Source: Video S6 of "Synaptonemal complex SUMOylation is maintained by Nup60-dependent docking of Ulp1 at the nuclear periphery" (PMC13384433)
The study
The authors study how the nuclear pore complex, the SUMO protease Ulp1 and the Polo-like kinase Cdc5 relate to SUMO modification and chromosome behaviour in budding yeast meiosis.

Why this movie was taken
Living diploid SK1 yeast in sporulation medium, held in prophase I by ndt80 deletion, carry copper-inducible CDC5, induced at 5 h in sporulation medium with 50 µM CuSO4. If this is Video S6, the core pore protein Nup84 is fused to VH16, a nanobody that binds GFP, designed to hold Ulp1-GFP at pores. Green should be Ulp1-GFP and magenta the histone Htb1-mCherry, marking chromatin. One panel, wide-field, in a microfluidic chamber at 30 °C; images every 15 min after induction. No clock is printed; the time of the first frame is not certain. Scale bar 2 µm.

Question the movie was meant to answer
Where is Ulp1 in these cells, and does its distribution or level change over time after Cdc5 is induced?

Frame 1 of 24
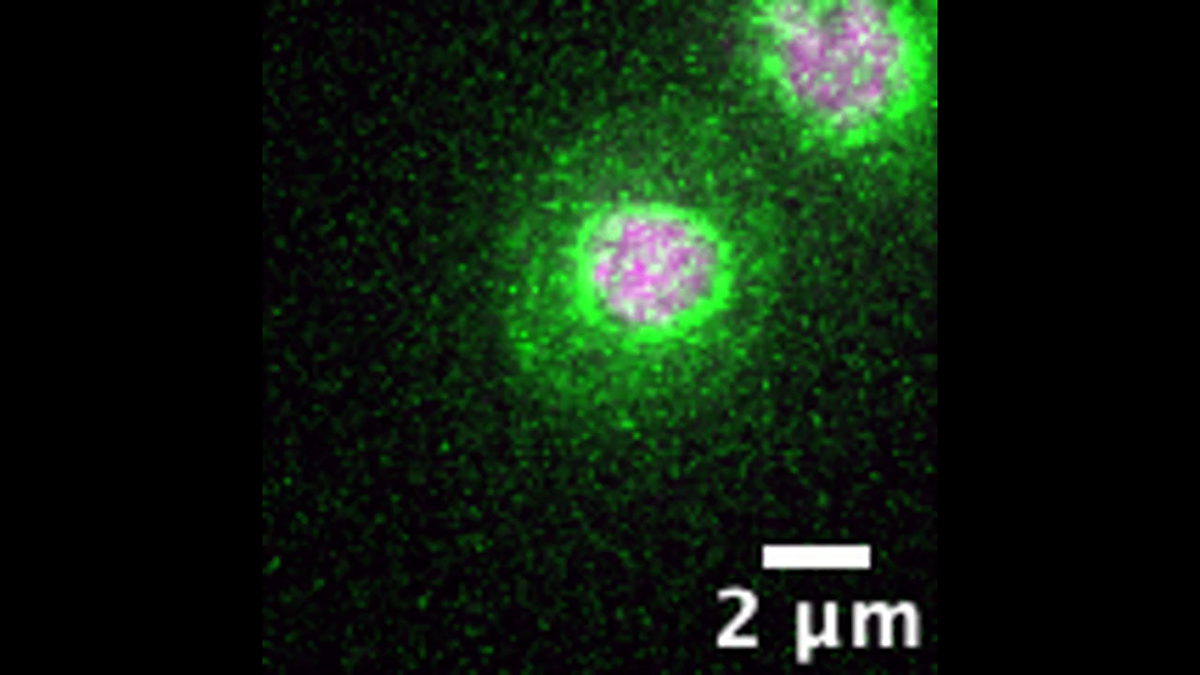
Ulp1 is concentrated at the nuclear envelope of this prophase I cell: Ulp1-GFP forms a nearly continuous rim around a single rounded mass of Htb1-marked chromatin, about 2.5 µm across. Ulp1 matures the SUMO precursor and strips SUMO from proteins. In other work, karyopherins and pore components anchor it at pores (PMC3216068), and its peripheral localization requires the basket protein Nup60 (PMC9754704); this restricts the substrates it can reach. Here Nup84-VH16 should add a second anchor by binding the GFP on Ulp1, and the strong rim is as expected, although normal anchoring could produce it too.

Without Ndt80, the cell cannot switch on the genes for leaving pachytene, including *CDC5*. Copper supplies Cdc5 alone, which in earlier studies is enough to trigger synaptonemal complex disassembly and joint molecule resolution. Cdc5 also drives partial detachment of the pore basket in meiosis: it phosphorylates Nup60 and releases it with Nup2 while the core stays (PMC9754704). That might free Ulp1; the tether tests whether Ulp1 stays.

The undivided chromatin fits the arrest, and the partly visible neighbour looks alike. Weak signal fills the cytoplasm, probably a minor Ulp1 pool plus autofluorescence; signal over the chromatin may be nucleoplasmic Ulp1 or out-of-focus envelope. The frame probably falls near induction, so it serves as a baseline, but it cannot show whether Cdc5 has yet acted.

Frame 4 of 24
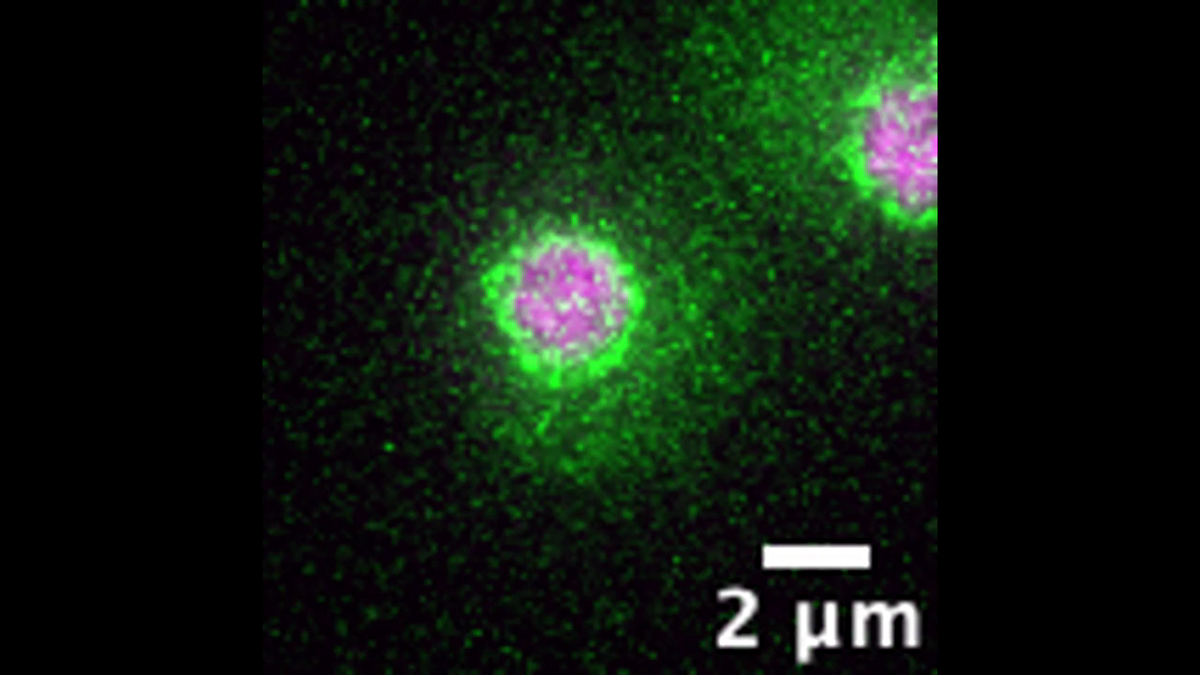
Ulp1 stays at the nuclear envelope over about 45 min: a bright, somewhat uneven rim still surrounds the chromatin in both cells. Its gaps and patches shift from frame to frame, so they are not evidence of Ulp1 loss or pore clustering, and signal over the central chromatin drops rather than rises, so nothing suggests release into the nucleoplasm. Copper has probably had time to induce some Cdc5 if imaging began near induction; in earlier work the same induction moved Nup60 off pores within an hour (PMC9754704). Retention fits the tether, but proving it needs the untethered strain.

The nucleus itself is mobile. It changes from oval, through a slightly angular outline, to nearly round, and in the last interval moves about 1.4 µm. The cytoplasm shifts the same way about half as far, so the whole cell is partly being carried, and the rest brings the nucleus to one side of the cytoplasm. In budding yeast prophase, actin acting through telomeres deforms the nucleus within seconds (PMC8656277); this could contribute, but images 15 min apart record only the net result, and cell rolling could look alike. Htb1 still marks one undivided mass, as expected without Ndt80.

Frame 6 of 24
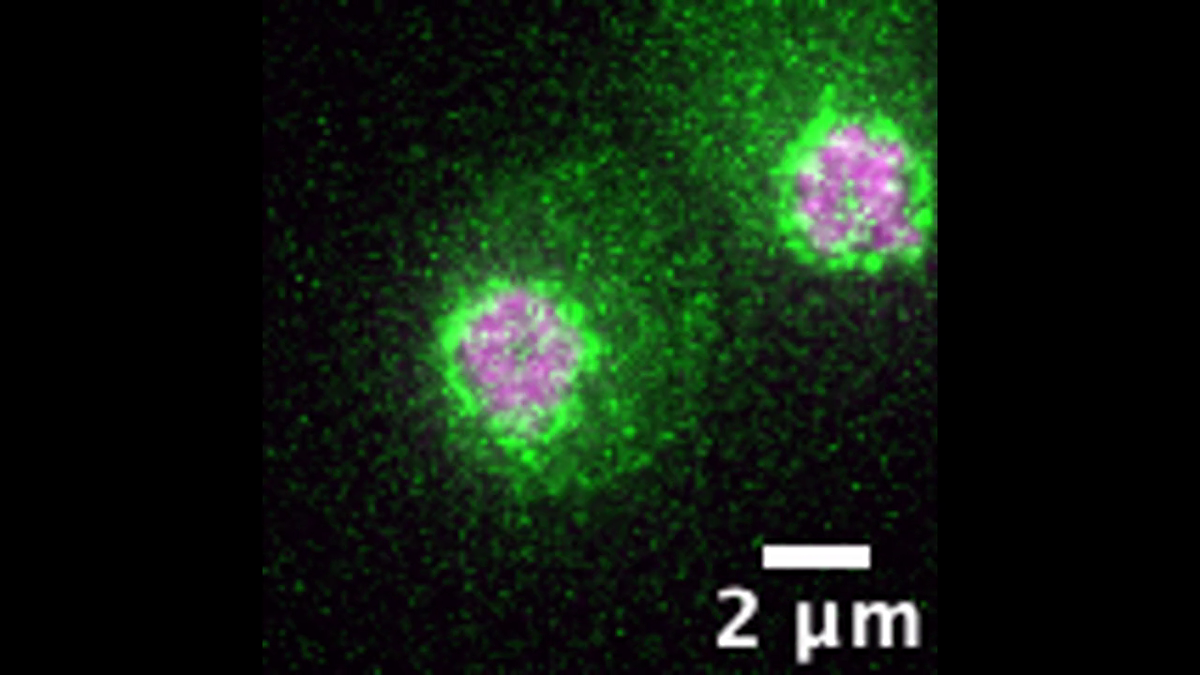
Ulp1 remains at the nuclear envelope about 75 min into the movie, even while the nuclei keep changing shape. In the central cell the rim forms strong arcs, then becomes more broken as the nucleus draws out into a blunt lobe at one pole; this is still within the earlier variation and shows no clear shift of Ulp1 into the nucleoplasm.

The central nucleus moves 0.7–0.8 µm per frame toward the cell edge. Its cytoplasm travels partly the same way, and the neighbour's cell body drifts alike, so both cells are probably being carried in the chamber. Beyond that drift, the central nucleus still advances about 0.4 µm per frame within its cell. The neighbour's nucleus shifts farther at first, then about 0.5 µm on a different course from the central one, and passes from oval to rounder with a corner. This remaining, unequal motion favours forces within each cell, perhaps actin acting through telomeres, though rolling remains possible.

Htb1 is weaker in the central lobe, which could be nucleolus or envelope leaving focus. The chromatin remains one mass, so the lobe is not evidence of division.

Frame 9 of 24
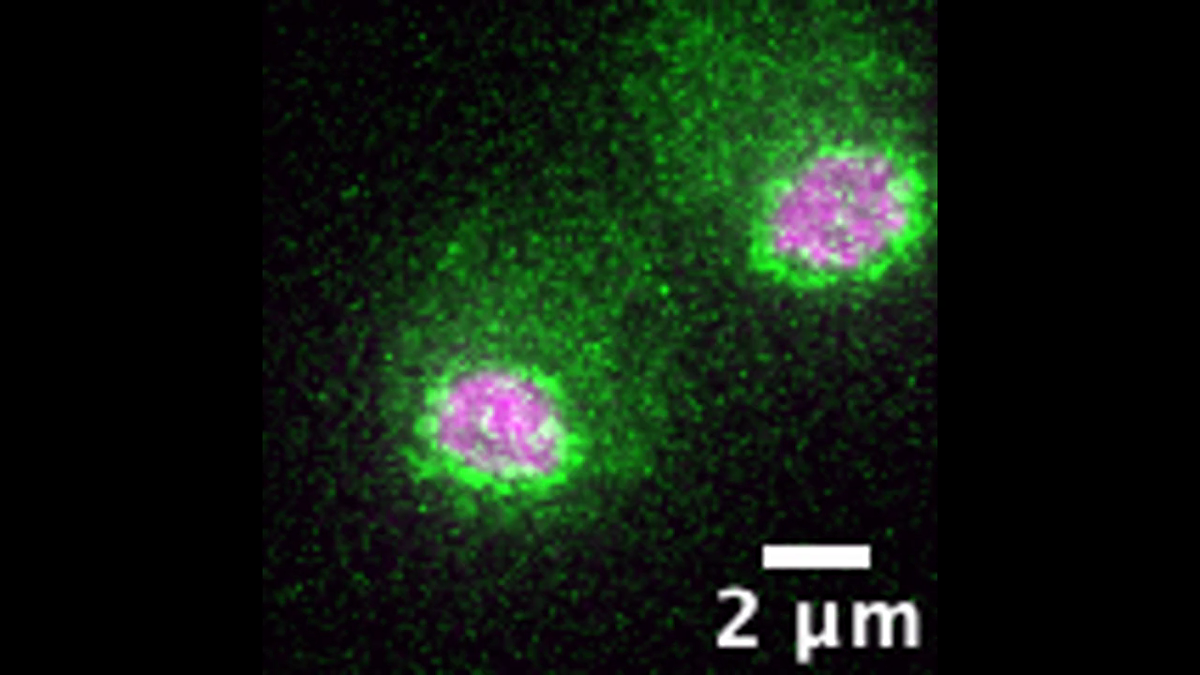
Ulp1 stays at the nuclear envelope in both cells about 2 h into the movie. The rim is patchy, with its strongest arcs shifting between frames, and neither nuclear interior nor cytoplasm gains Ulp1 clearly. If Cdc5 has built up by now, it has not caused bulk release of Ulp1. That fits the Nup84 tether, but a small fraction exchanging between pools would be missed.

The central nucleus loses its lobe within one frame, so the lobe was a passing deformation or change of view. The nucleus then travels to the cell edge, slows from about 0.6 to 0.3 µm per frame and becomes a flattened oval. Both cell bodies drift the same way, so well under half of this travel is movement within the cell. The neighbour's nucleus swings outward and returns, a reversal its steadily drifting cytoplasm does not share. Such reversals could be the net result of many brief actin and telomere pulls, or of rolling.

Htb1 marks smaller, slightly brighter central chromatin, probably because of orientation or focus; with the mass undivided, this is not evidence of meiosis I.

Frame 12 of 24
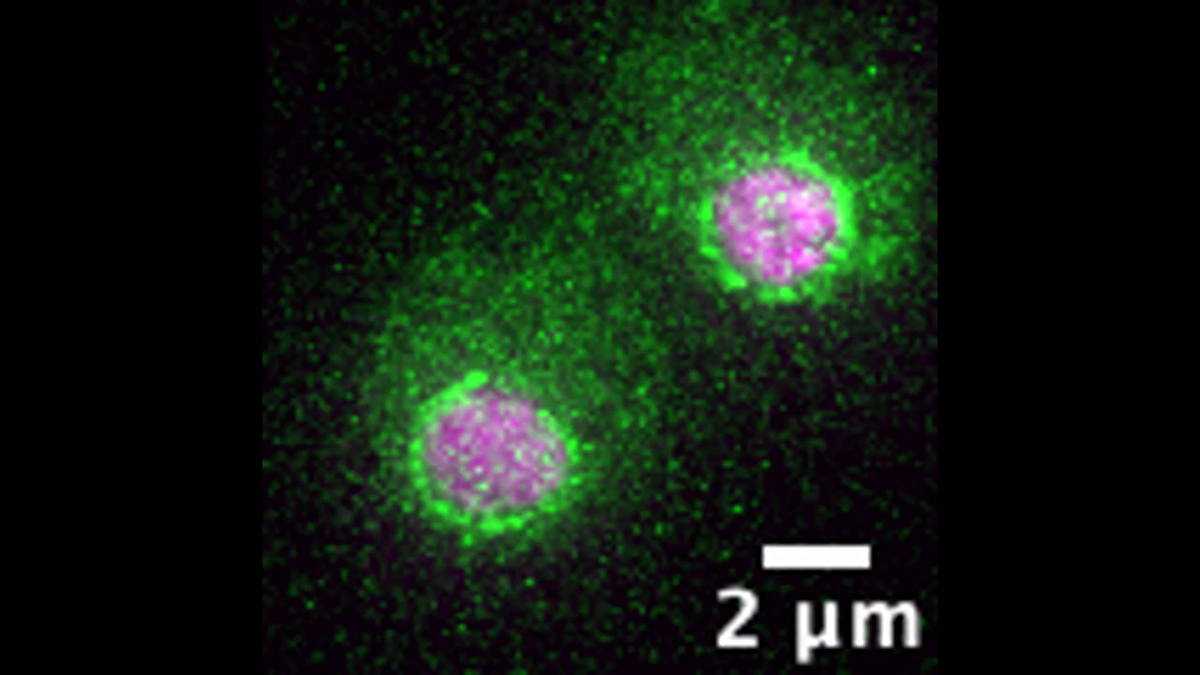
Ulp1 remains at the nuclear envelope of both cells at about 2 h 45 min. By now its rim is thinner and more clearly outlined around rounder nuclei, with no steady gain inside or in the cytoplasm. The sharper outline probably reflects envelope shape and focus rather than new Ulp1 binding; the central rim in fact ends slightly dimmer, while the neighbour's holds. The result is still retention, consistent with the Nup84 tether.

The neighbour's nucleus rounds up and moves inward about 0.9 µm within one frame, then stays round and nearly still. Its cytoplasm does not follow that step, which makes this the clearest nuclear movement within a cell so far. The central nucleus first moves sideways, largely with its whole cell, then advances along the cell edge as it fills out. Rounding could mean weaker pulling on telomeres, perhaps because Cdc5 is driving pachytene exit, but a pause or a change of view would look the same.

Central Htb1 spreads again into a broader, dimmer mass, so its earlier compactness was not lasting condensation. The neighbour's chromatin becomes brighter and patchier, but single chromosomes are not resolved, and both masses remain undivided.

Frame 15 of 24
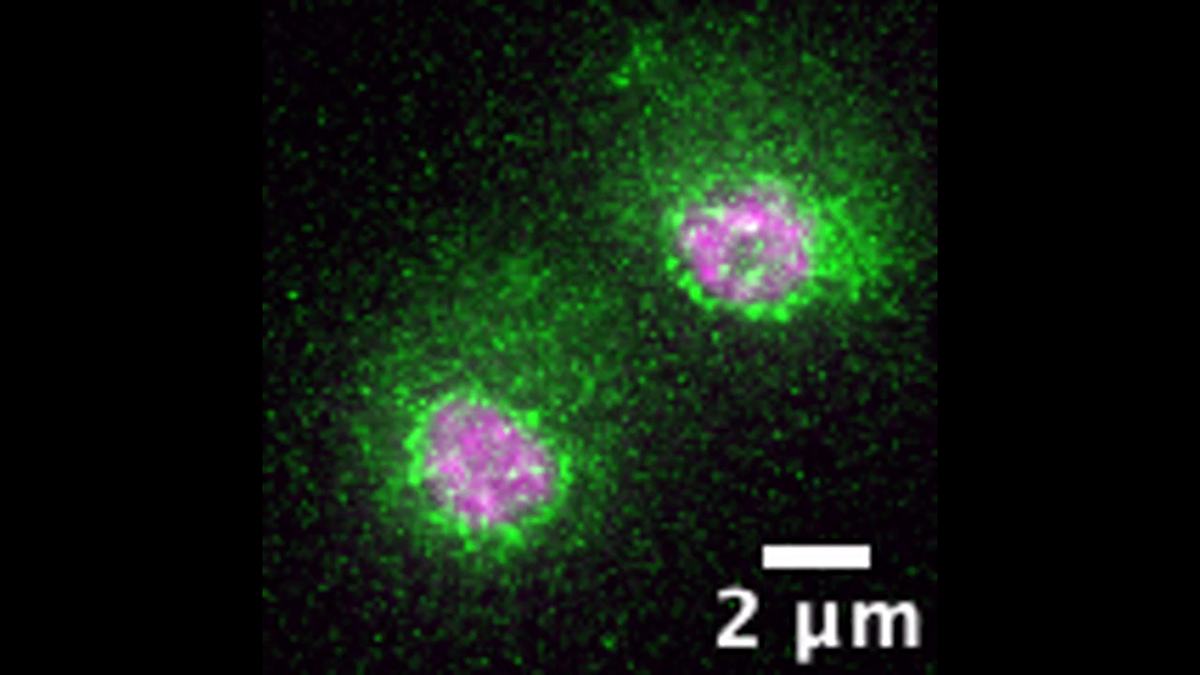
Most detectable Ulp1 is still at the nuclear envelope about 3.5 h into the movie, so bulk release has not occurred. The central rim is now about a quarter dimmer than at the start and has lost a little more than the cytoplasm beside it; bleaching, less Ulp1 or slow leakage could each contribute. The neighbour's rim also dims and becomes more beaded, weakest on its upper side, although it held strong arcs one frame earlier, so part of this may be tilt or focus. A Ulp1-GFP haze builds in the cytoplasm beside that nucleus, on the side it is moving away from; it could be a small unbound pool, but newly exposed cytoplasm, out-of-focus envelope or autofluorescence is as likely.

The neighbour's Htb1 opens into a ring around a chromatin-poor centre, clearest over the last two frames. Chromosomes may lie along the envelope, or the nucleolus may be seen face-on. Ulp1 signal over this chromatin rises slightly as the rim softens, which could be nucleoplasmic Ulp1 or envelope above or below. Separated chromosome sets are not seen.

The neighbour's nucleus moves steadily, about 0.2 µm per frame, partly with its cell and partly toward the cell centre, while the central one wobbles and becomes angular again. The central nucleus's earlier rounding was therefore not a lasting loss of force on the envelope.

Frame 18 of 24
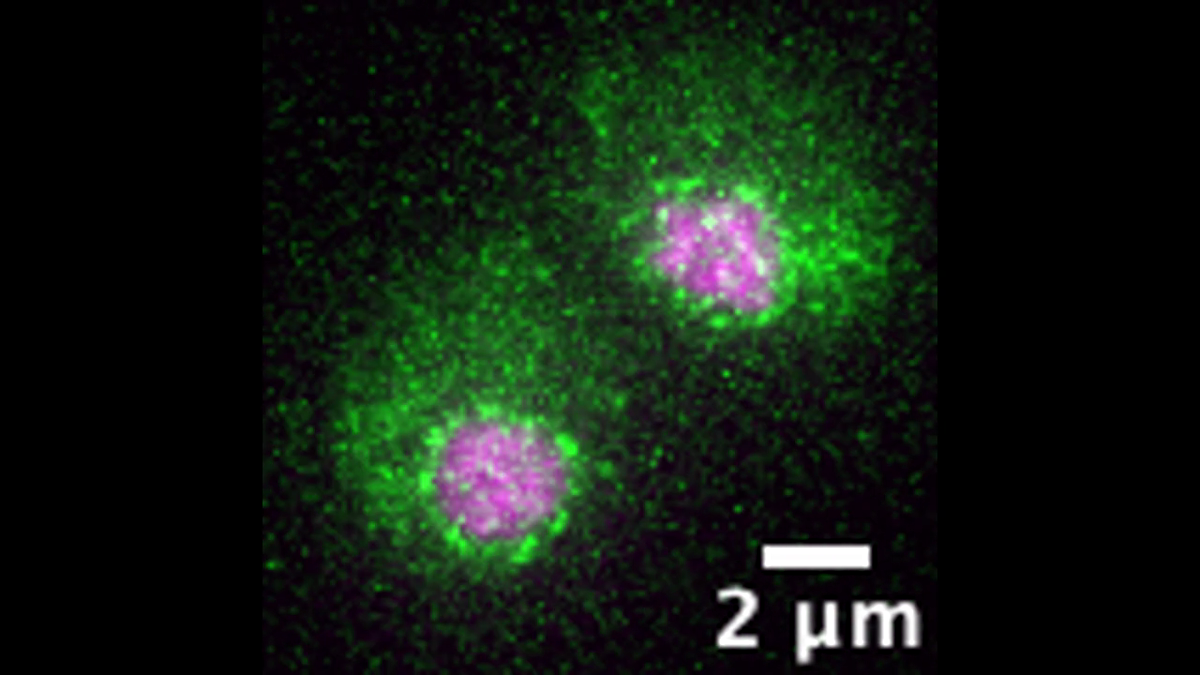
Ulp1 is still mainly at the nuclear envelope about 4 h 15 min into the movie, but its rim keeps losing strength against the cytoplasm in both cells. The neighbour's rim forms strong arcs for two frames, with its upper side still weak, then breaks into scattered patches barely brighter than the signal over the chromatin. The central rim is a beaded outline, nearly 30% dimmer than at the start, while its cytoplasm has dimmed much less. Equal bleaching of one Ulp1-GFP pool would not produce that difference, so a slow shift of Ulp1 or a cytoplasm dominated by autofluorescence is more likely.

The neighbour's haze persists, with one brief bright patch against the nucleus, and a similar haze is now clearer beside the central nucleus. In both cells it lies on the side the nucleus is moving away from, so newly exposed cytoplasm or out-of-focus envelope could explain it; slight Ulp1 leakage cannot be excluded.

The neighbour's chromatin-poor centre breaks up and fills within two frames, which favours a change of view or chromosome movement over stable relocation to the envelope. That nucleus is briefly notched and finally angular, while the central one becomes round, so forces on the envelope, perhaps from actin through telomeres, probably still vary in each cell. Both chromatin masses remain undivided.

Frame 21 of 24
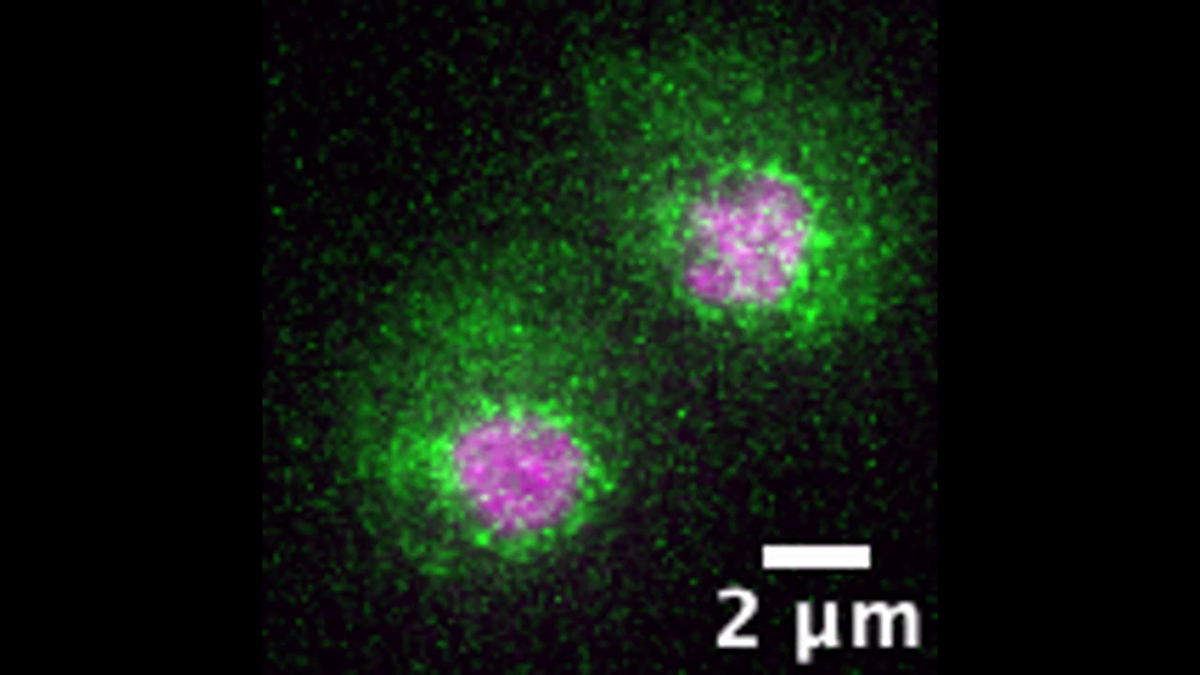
Ulp1 still outlines the nuclear envelope about 5 h into the movie, though less strongly in both cells. The central rim forms one strong arc facing the cell edge, then breaks into beads. A bright clump of haze appears in the nearby cytoplasm, and by the last frame the rim merges with haze on that side while staying traceable elsewhere. The centre of this nucleus becomes no brighter, so Ulp1 is not spilling into the nucleoplasm. The neighbour's rim is faint and patchy, and in the last frame scarcely stands out from the signal over its chromatin; with only one such frame, tilt or focus is the likeliest cause.

The haze persists in both cells. The neighbour's nucleus has now moved toward its haze rather than away from it, which weakens the idea that newly exposed cytoplasm produces it. A small unbound Ulp1 pool, autofluorescence and out-of-focus envelope remain possible.

Both nuclei move little at first, then shift about 0.8 µm and 0.5 µm in the same direction in the last interval. Both cell bodies follow by about 0.3–0.4 µm, so roughly half is shared drift. The neighbour's nucleus rounds up with a small chromatin-poor pocket, then becomes angular with an Htb1-poor notch, perhaps nucleolus. Both chromatin masses remain undivided.

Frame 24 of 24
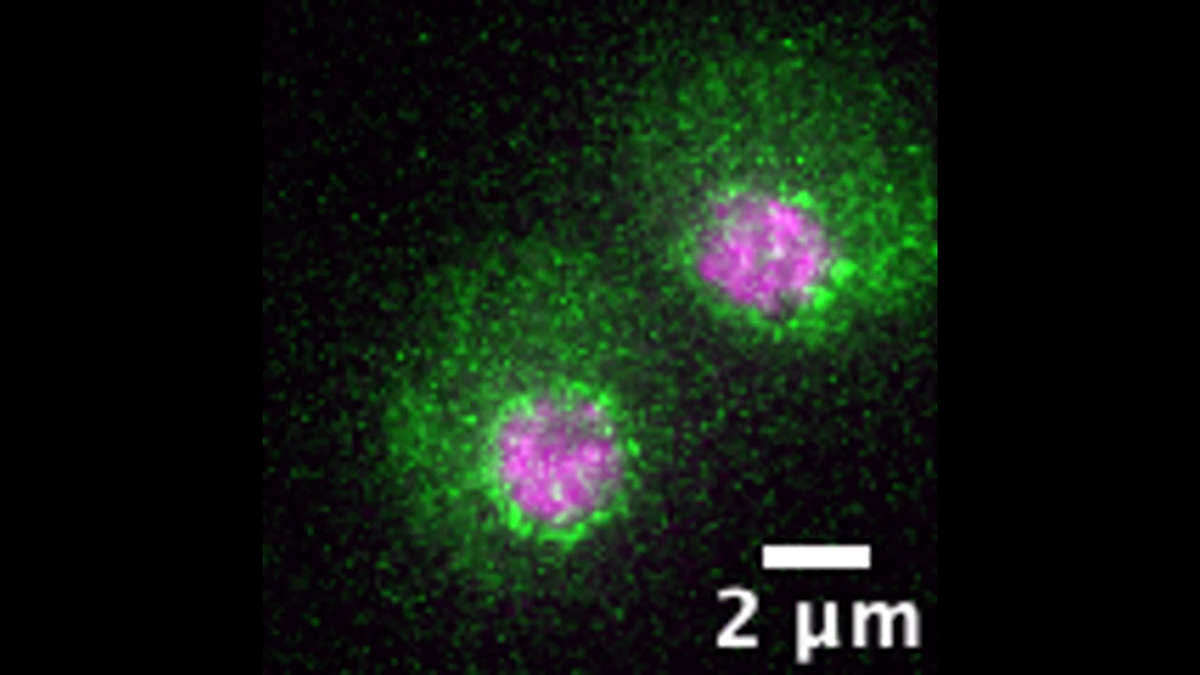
Ulp1 is still concentrated at the nuclear envelope about 5 h 45 min into the movie. The central rim blurs for one frame, then resolves again into arcs and a beaded outline, so that blurring was not lasting release. The neighbour's rim is fainter and fluctuates, ending brightest beside its cytoplasmic haze. The haze persists in both cells and could include a small unbound Ulp1 pool, but there is no steady nucleoplasmic gain.

The central nucleus rounds up and shifts about 0.8 µm, but both cell bodies move together about 0.7 µm the same way, so shared drift explains most of this displacement. Htb1 is patchier in the central nucleus at the end, and Htb1-poor areas at the edges of both nuclei may be nucleolus; both chromatin masses remain undivided, as expected without Ndt80.

Across the movie, Ulp1 stays mainly at the envelope, consistent with Nup84-VH16 holding it there, but not at full strength: the central rim ends at least a quarter dimmer than it began, while the cytoplasm beside it loses far less. Early saturation makes this an underestimate. Bleaching, falling Ulp1 level and slow leakage are not separated here, and showing that the tether is responsible requires the untethered strain. Cdc5 induction itself is not visible here.

